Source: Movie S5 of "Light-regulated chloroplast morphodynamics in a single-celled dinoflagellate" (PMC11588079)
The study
The authors expose living cells of Pyrocystis lunula, a nonmotile, crescent-shaped, photosynthetic alga about 100 µm in size with a thick, stiff cell wall, to different light conditions, and use microscopy, image analysis and modelling to study how the chloroplast material inside the cell behaves.

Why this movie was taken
It is the second example of global stimulation, in which the whole cell is lit with blue light (470 ± 50 nm, 0.6 mW/cm² according to the methods). No drug or genetic label is used. The signal is the natural autofluorescence of chlorophyll (excited at 640 nm, collected at 680 to 740 nm), shown with a red look-up table from black through red to yellow, so it marks the chloroplasts; the cell wall is not labelled. Imaging is by spinning-disk confocal z-stacks; how the stacks were flattened for the movie is not stated. Single panel, 88 frames; the printed clock runs from 0.0 to 9.6 min. Scale bar 30 µm.

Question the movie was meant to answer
Does the shape, arrangement or position of the chloroplast material change during blue light exposure, and if so how, where and how fast?

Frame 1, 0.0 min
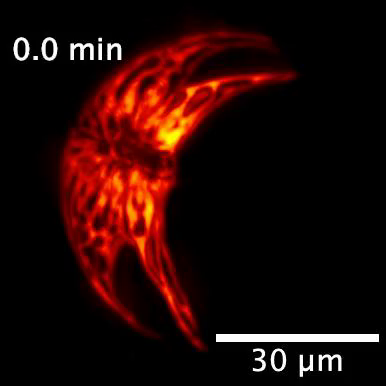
Pyrocystis lunula is a single cell that cannot swim away from excess light or toward a better light field, and its thick wall keeps the outline fixed. Any adjustment of light capture must therefore come from rearranging its contents. Chlorophyll autofluorescence reports only the chloroplast material; wall, nucleus, vacuole and cytoskeleton are unlabelled. In this species, chloroplasts are known to spread outward or withdraw toward the cell centre with the day-night cycle, trading places with the light-emitting organelles (PMC7084563), and also with light level; the cytoskeleton is thought to drive that transport. Whole-cell blue light now tests whether the chloroplast material rearranges within minutes, long before growth could matter.

At the start the chloroplast material is widely spread, spanning about 55 to 60 µm end to end and reaching far into both arms of the crescent. It forms a connected meshwork of strands that fan out from the middle and run lengthwise, densest on either side of a chlorophyll-poor central band, probably the nucleus and surrounding cytoplasm. In each arm the strands split into an outer and an inner branch around a large chlorophyll-free space, probably vacuole, while smaller gaps perforate the mesh. These openings leave room for the network to fold or compact, but one frame cannot show whether it is moving.

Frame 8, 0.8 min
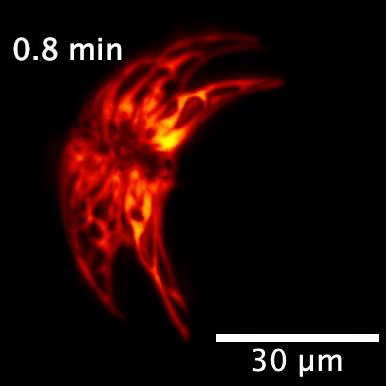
The cell has begun withdrawing its chloroplast material from both arms toward the middle, probably an avoidance response that reduces its light-capturing area. The network barely moves for the first 0.2 min, so retraction begins within about half a minute of the start of the recording. It is then uneven: the outer branch of the lower arm pulls back about 7 µm and its inner branch about 4 µm, while both upper branches retreat 2 to 3 µm. The central band stays in place as the arms converge on it, which rules out drift of the whole cell.

The strands remain connected, and the junctions and gaps between them shift inward too, so this is transport rather than tip bleaching. Some gaps shorten while others stay open or widen, so the mesh deforms rather than shrinking uniformly. Cytoskeletal motors probably pull it inward, but they are unlabelled, and which photoreceptor acts is unknown here.

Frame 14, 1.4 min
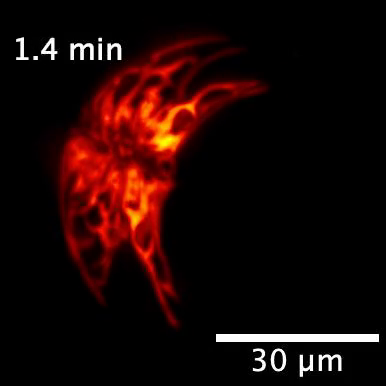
The cell keeps withdrawing its chloroplast network from both arms, and the upper arm, which lagged at first, has caught up. In 0.6 min both inner branches retreat about 3 µm and the lower outer branch 4 to 5 µm. The upper outer branch opens into two faint strands that end 3 to 6 µm further back; dimming may exaggerate the larger value. Whole-cell light is thus driving a response in both arms, with local differences in speed.

The compaction is taken up mainly near the middle. In both inner branches the junctions between strands travel about as far as the tips, while material beside the central band moves less than 1 µm. The outer parts are therefore carried inward largely intact, and the mesh between them and the centre shortens: the large gap in the upper inner branch becomes shorter and rounder. The network's flanks hardly shift, so it folds lengthwise without spreading sideways. Inward pulling on strands anchored near the centre would probably produce this pattern.

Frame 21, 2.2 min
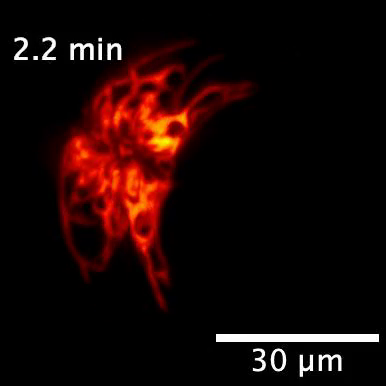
The cell keeps withdrawing chloroplast material without pause. In 0.8 min the lower outer branch retreats 5 to 6 µm, the upper outer strands 4 to 6 µm and the lower inner branch about 4 µm, near their earlier speeds. The upper inner branch slows, moving 2.5 to 3 µm, a drop from about 5 to roughly 3.5 µm/min.

The compaction is no longer confined to the middle. In the lower inner branch the main junction advances only about 1.5 to 2 µm, so the stretch between it and the tip shortens by about 2 µm. In the upper inner branch that stretch shortens little, because its base is drawn in about as far as its tip while the gap nearer the centre shrinks and rounds. Material around the central band is probably becoming packed, so incoming strands start to fold further out.

In the lower outer branch, the cross-strand and tip move inward together, and the gap between them widens into a round opening. The outer strand retreats along its own path, presumably just beneath the rigid wall, so the network changes shape without spreading beyond its earlier flanks.

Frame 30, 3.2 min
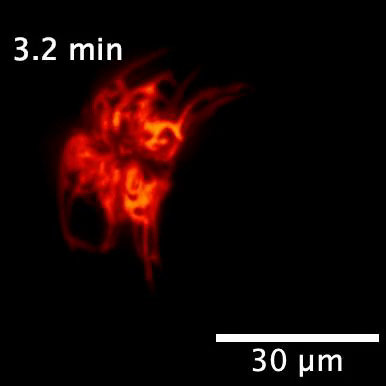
The cell packs its chloroplast network closer to the centre by closing gaps in the mesh. In the lower inner branch, the round gap flattens from about 5 µm long to a slit of 1 to 2 µm, mostly after 2.6 min. The junction beyond it moves in about 5 µm and the tip 5 to 6 µm, so the outer strands are hauled in with little shortening. This weakens my earlier idea that a packed centre pushes folding outward.

In the lower outer branch, the cross-strand moves in about 5 µm, squeezing out smaller gaps, while the large opening beyond it persists and the free end that projected past it is drawn in, leaving a closed loop. The upper outer strands retreat another 5 to 6 µm. The two prongs at the end of the upper inner branch behave differently: the shorter retreats about 3 µm, while the longer slows to just over 1 µm and trails a faint wisp. Its base moves in 1.5 to 2 µm, only slightly more than its tip, so the strand is mostly carried inward whole and any stretching is too small to establish.

The flanks still do not bulge. Fluorescence dims overall despite the packing, so bleaching or quenching makes brightness a poor measure of density.

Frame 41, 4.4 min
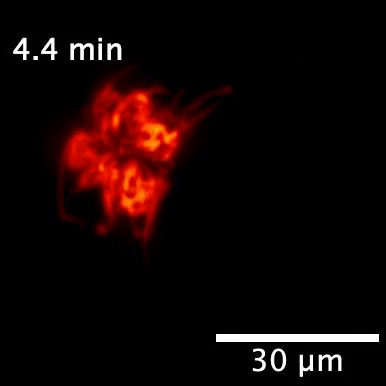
The cell is still withdrawing chloroplast material from both arms with little loss of speed. Over 1.2 min the lower outer loop pulls in about 4 to 5 µm. In the lower inner branch the bright end retreats about 7 µm and the cross-link behind it about 4 µm, leaving a thin, faint tail. The longer upper inner strand retreats 2 to 2.5 µm, rather faster than just before, while its base also moves in more than 1 µm; this is continued inward transport and gives no evidence of recoil.

Folding has again moved outward. In the lower inner branch, the junction bordering the narrowed gap advances only about 1 µm, so the strands beyond it shorten by several micrometres. This partly revives the idea that the packed centre resists further compaction. At the upper inner base, a strand arching over a gap collapses into a notch, closing most of that space.

The network also seems to lose links. The two upper inner prongs, joined by a cross-link until about 3.4 min, come to lie as separate strands by about 3.9 min, and the shorter retreats about 4 µm. From about 4.2 min the strand closing the large lower outer loop thins and seems to part, leaving a small knob at the end of the loop's inner side. Either may be a true break, or a link too thin and dim to detect.

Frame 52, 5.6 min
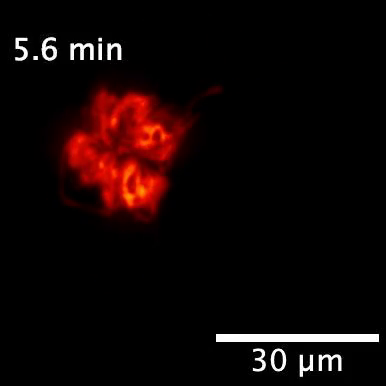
The cell's withdrawal is approaching its limit in the lower arm, where the short remaining strands are drawn into the central mass. The lower inner tip and the outer loop each retreat about 3 µm, mostly before 5.1 min, then creep less than 1 µm. The long upper inner strand, with most distance left, still retreats about 2 µm at a fairly steady pace, while the faint upper outer strands shrink back into the mass or fade below detection.

Bodies flanking the central band change much less: the lower bright ring's far edge moves in about 1 µm, and the upper notch closes into a small hole. Resistance from the packed mesh probably slows the retreat, though weaker pulling would look similar.

The lower outer loop is again visibly continuous, so my suspected break was probably an undetected thin link, although rejoining is possible. Its persistence suggests that the network can compact while keeping distant strands connected.

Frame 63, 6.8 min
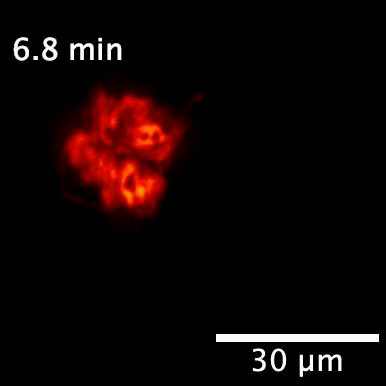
The cell has nearly finished compacting its chloroplast network, but it is still reeling in the last long strand of the upper arm. That inner strand retreats another 3 to 4 µm, slowly at first and then fairly steadily, and the shorter spur beside it draws back about 2 µm. By contrast, the lower inner tip and the bodies flanking the central band move only about 0.5 µm. Because traction evidently persists where there is still slack, the plateau elsewhere fits resistance from packed material better than a cell-wide loss of pulling, although local weakening remains possible.

In the lower arm, the outer loop flattens by about 1 µm toward the centre, and the small opening at the inner tip closes. The larger ring and the pair of small holes near the upper base persist, as does the chlorophyll-poor central band, so these spaces probably contain something that resists closure, such as vacuole or nucleus.

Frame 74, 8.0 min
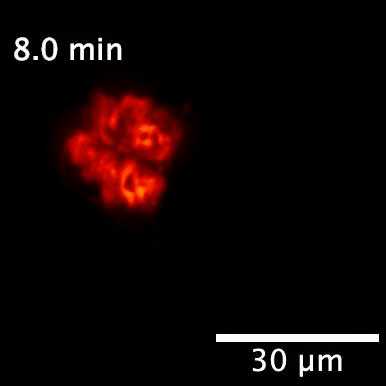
The cell has almost finished clearing chloroplast material from its arms, and what remains is mainly removal of the last thin outliers. The upper inner strand draws in another 3 µm or so at a fairly steady pace, leaving only a faint remnant just outside the compact mass. In the lower arm, the angular outer loop is pulled 1 to 2 µm inward before fading almost from view. The loop's link may have become too thin or bleached to detect, so its fading does not show detachment.

The lower inner tip retreats by about 1 µm or less, and the bodies flanking the central band barely move. The main mass now fits within about 22 to 23 µm, against the initial spread of 55 to 60 µm. The ring, paired holes and central band remain open despite continued traction on the strand, which again fits local resistance to compaction. No strand re-extends, so the cell shows no sign of relaxing its response under this light.

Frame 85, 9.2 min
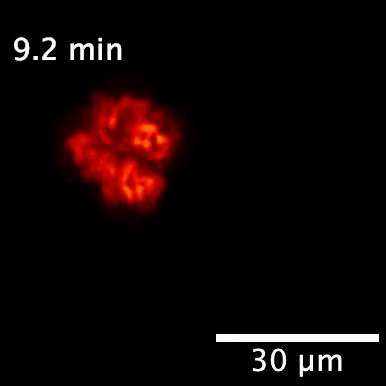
The cell has reached a near-steady compact state, with its chloroplast material held around the centre under continued blue light. The last remnant of the upper inner strand creeps in another 1 to 2 µm and fades into the edge of the mass by about 9.0 min. The faint lower outer loop and a wisp beyond the lower inner tip drop below detection, though overall dimming means some thin links may remain.

The main mass still spans about 22 µm and its flanks barely shift, so with little outlying material left to reel in, visible transport has nearly stopped. Fine adjustment continues inside: the lower ring's far edge moves in about 0.5 to 1 µm and its opening narrows slightly, so this space is not completely rigid. The paired holes and central band persist. Nothing re-expands, which suggests the pull is maintained or the packed mesh is slow to spring back; only a return to dim light would tell these apart.

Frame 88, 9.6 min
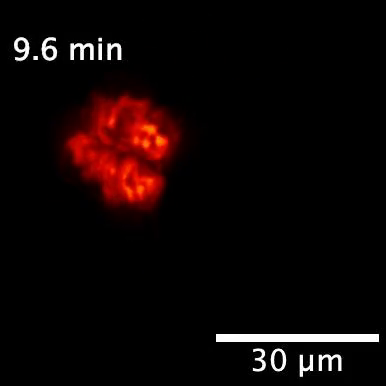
The cell holds its chloroplast material in the compact state, and no further net transport is visible over this last 0.4 min. The bodies flanking the central band, the lower ring and the paired holes keep their positions to within about 0.5 µm, and nothing extends back into the arms. Slight dimming continues without matching movement, so it probably reflects bleaching or quenching rather than loss of chloroplasts.

The cell has thus reduced a spread of 55 to 60 µm to about 22 to 23 µm in under 10 min, mostly in the first 5 to 6 min, by folding a connected network and closing many of its gaps. This probably protects the photosystems through a smaller exposed area and more self-shading, although photodamage was not measured. The plateau fits pulling balanced by resistance from the packed mesh. Without a dark control or a return to dim light, this movie alone cannot prove blue-light dependence or show reversibility.

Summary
*Pyrocystis lunula* cannot swim and has a stiff wall, so it must adjust light capture by moving its chloroplasts internally. At 0.0 min its chlorophyll-bearing material formed a connected meshwork reaching 55 to 60 µm end to end, fanning from a chlorophyll-poor centre, probably nuclear, into both arms. Withdrawal began within about half a minute. By 2.2 min the lower outer tip had retreated about 17 µm, and the lower inner and upper inner tips about 8 to 10 µm. Strands stayed largely connected while the mesh folded and many gaps closed, first mainly near the centre and later further out. By 4.4 min most material was packed into lobes around the centre. The lower arm kept its pace until about 5 min, then slowed sharply as its strands ran out; the long upper inner strand, slower since about 2 min, was still being drawn in at 8.0 min. By about 9 min the cell held a compact mass about 22 to 23 µm across, unchanged to 9.6 min. Cytoskeletal pulling against a resisting mesh probably explains this; reduced light exposure is its likely function.

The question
Yes. The movie clearly answers how the material rearranges, where and how fast. It retreats from both arms to the cell centre, shrinking from 55 to 60 µm down to about 22 to 23 µm long without bulging sideways; width across the middle falls only from about 21.5 to 20 µm, while the lower outer flank is cleared. Tips move at roughly 3 to 8 µm/min over the first 2.2 min, and most compaction is over by 5 to 6 min. The frames at 0.0, 2.2 and 4.4 min show retraction and folding; those at 8.0 and 9.6 min show the plateau. The nearly stationary centre excludes whole-cell drift, and inward-moving junctions exclude bleaching as the main cause. The movie only partly addresses cause: with no dark control, other wavelength or recovery period, it cannot establish blue-light dependence or reversibility. The same paper's Movie S6 supplies the recovery for another cell: after blue light is switched off at 14 min and red light is placed, strands grow back out over more than an hour, far more slowly than they were withdrawn.

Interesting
1. The network shortens by more than half without widening at its flanks. Its open mesh may let strands fold into gaps, avoiding collision with the wall. I am fairly confident in the projected view, but thickening in depth could be hidden. Full z-stack volumes, with the wall and vacuole labelled, would test this.

2. Strands in one cell retreat at different speeds under uniform light. The long upper inner strand slowed from about 5 µm/min to about 1 µm/min at 2.2 to 3.2 min, then continued at 1.5 to 3 µm/min, while the prong beside it retreated faster and their cross-link vanished by about 3.9 min. Local differences in pulling, or drag along the wall, could explain this. Confidence is fairly high for the motion, low for the cause and for a true break. Cutting strands with a laser and watching for recoil would test tension; actin or microtubule inhibitors would test what pulls or holds them.

3. A ring, small holes and the central band outlasted most gaps. They may enclose nucleus, vacuole or other organelles that limit compaction. Their persistence to the end is fairly certain, though the ring narrowed and the smallest holes are near the resolution limit; their contents are a guess. Live nuclear and vacuolar dyes would identify them.

